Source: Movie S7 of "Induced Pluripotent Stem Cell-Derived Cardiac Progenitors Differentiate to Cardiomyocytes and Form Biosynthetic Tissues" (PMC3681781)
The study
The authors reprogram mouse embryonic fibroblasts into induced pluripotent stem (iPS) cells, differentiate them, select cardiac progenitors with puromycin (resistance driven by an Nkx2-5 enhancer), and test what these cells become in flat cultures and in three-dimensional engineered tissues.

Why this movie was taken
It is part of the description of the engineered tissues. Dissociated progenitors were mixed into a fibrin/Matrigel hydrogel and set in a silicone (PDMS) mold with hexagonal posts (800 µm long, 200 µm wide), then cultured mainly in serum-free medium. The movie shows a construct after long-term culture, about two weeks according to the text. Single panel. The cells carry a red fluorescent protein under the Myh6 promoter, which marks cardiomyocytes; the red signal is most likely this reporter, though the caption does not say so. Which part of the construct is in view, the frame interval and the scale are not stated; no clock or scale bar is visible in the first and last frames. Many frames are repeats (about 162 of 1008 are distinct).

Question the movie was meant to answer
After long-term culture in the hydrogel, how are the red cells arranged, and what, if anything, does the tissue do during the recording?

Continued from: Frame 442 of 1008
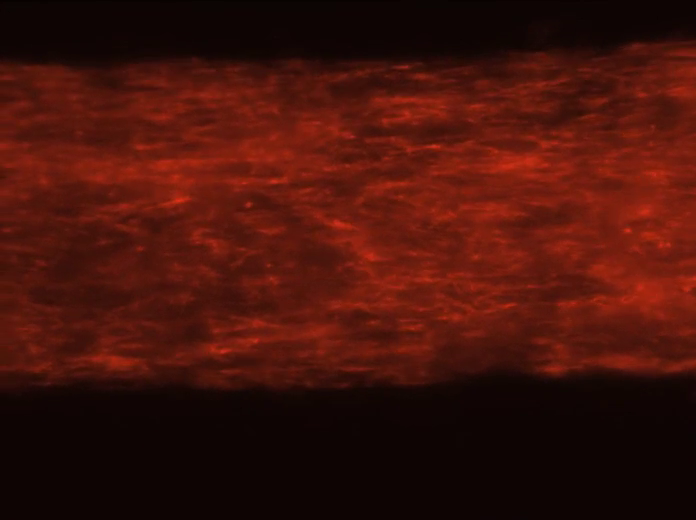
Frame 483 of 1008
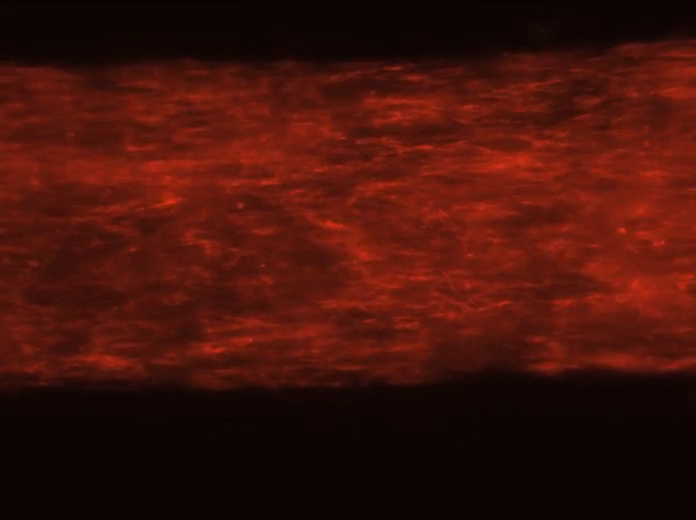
The strip sways repeatedly and contracts briefly near the end, and these are two different movements. It makes about five sideways excursions toward the same margin, by roughly 4-10% of its width, and recoils after each. The end that swings farther is the same in the largest, so the tissue pivots or bends. Cell spacing hardly changes in these swings. Between the second and third, the strip stays near one position over several distinct images, so it is not always in motion.

Near the end it makes a stronger stroke along the axis, in the opposite sense to the slide that accompanies the sway, by about 13% of its width in one step. Its cells draw together by about 1% and the strip widens by about 0.6%; most of the stroke recoils in the next image. A smaller axial stroke with similar shortening follows and also recoils. Coupled cardiomyocytes probably drive these strokes, with sarcomeres here shortening a little, and tensioned matrix supplies the return.

A rounded cell near the less-swinging end fades at each outward sway and is sharp again on most returns, so depth movement accompanies the sway. Whether the sway comes from tissue elsewhere or from a stage or medium disturbance is not shown. Distinct images come about every three frames, so faster motion could be missed.

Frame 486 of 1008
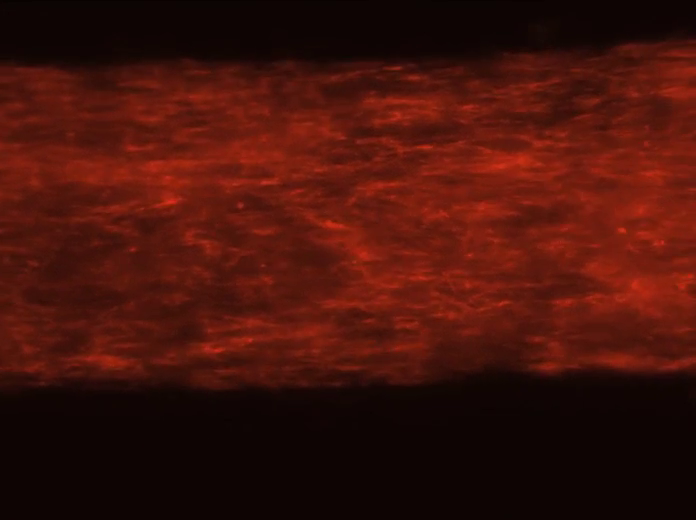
The strip shows no movement here: its elongated cells, the rounded cells toward both ends and both margins keep the position, spacing and focus they had at the end of the last recoil. Each distinct image lasts about three frames, so this is most likely the same moment shown again. It therefore says nothing about whether the cardiomyocytes are resting between twitches, holding tension or failing to fire.

The stillness neither supports nor weakens the case for recurrent, coupled twitching, and it leaves a rhythmic outside disturbance possible as the cause of the sway. The unchanged Myh6 reporter pattern is no evidence of inactivity either, because it reports cell identity and not calcium or force.

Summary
Cardiomyocytes derived from iPS progenitors form a compacted strip in which elongated, probably Myh6-reporter-positive cells lie mostly along the long axis, somewhat less neatly in a duller patch. This alignment, present at frame 1 and kept to the end, lets small sarcomere forces add up. Calcium-triggered shortening in coupled cells probably drives the beat, and the tensioned matrix recoils.

From frame 1 to about 340 the visible segment shortens and lengthens along its axis again and again, by up to 2-3%, often reversing at the next distinct image. It usually widens by 0.5-1.5% as it shortens. From about 355 to 530 it stays mostly long and shortens only briefly, near 377, 425, 475-481 and 533. From 540 to the end shortening becomes frequent again, but less regular. Throughout, the strip also slides along its axis and sways sideways over a total range of about 17% of its width, with little relation to its length. Distinct images come about every three frames, and there is no clock, so no beat rate can be given. The sparse stretch could be slower beating or beats missed between images.

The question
The movie answers most of it. The arrangement is clear: frames 1, 227 and 486 show densely packed, mostly axial streaks across the strip, with a duller, less ordered patch. The tissue moves as a connected unit and, beyond being carried, repeatedly changes length. Beating is by far the likeliest cause: local shortening with widening (57-59, 84, 425-427) cannot come from stage drift, and tilt should not widen the strip. The long state between isolated shortenings (355-530) is probably rest, so the shortenings are probably active. It is not proven, since muscle outside the view also pulls, and this reporter shows neither calcium nor force. The companion calcium movie (S8) shows transients recurring across a whole patch about every half second, which supports coupling in constructs of this kind. Rate, synchrony, force and sarcomere structure remain unresolved here, and the reporter's identity is itself inferred.

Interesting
Shortening is uneven. Averaged over many long and short images, local strain rises from just over 1% toward one end to about 3% toward the other. Stronger or softer muscle, or distance from an anchor, could explain it. I am moderately confident of the gradient and unsure of its cause; map strain at high frame rate with calcium imaging, then stain sarcomeres.

Sway and shortening are separable. Sideways swings continue while spacing stays nearly constant (395, 413, 463), whereas isolated shortenings come with or close to a strong axial stroke (349-351, 377-381, 425, 475). Contraction in another arm of the construct or an outside disturbance could drive the sway. Track the posts and fixed beads, and repeat with blebbistatin, which should abolish myosin-driven motion only.

Compaction and alignment may not be the cardiomyocytes' work alone. In a similar fibrin hydrogel, pure mouse embryonic stem-cell cardiomyocytes stayed rounded with minimal gel compaction, and adding fibroblasts gave compaction and, with fetal fibroblasts, more spread and aligned cells (PMC5299411). Reporter-negative cells descended from the selected progenitors may play that part here; staining for smooth muscle and fibroblast markers would tell. Rounded cells crossing focus with the sway (443-483) also show that the strip moves in depth.

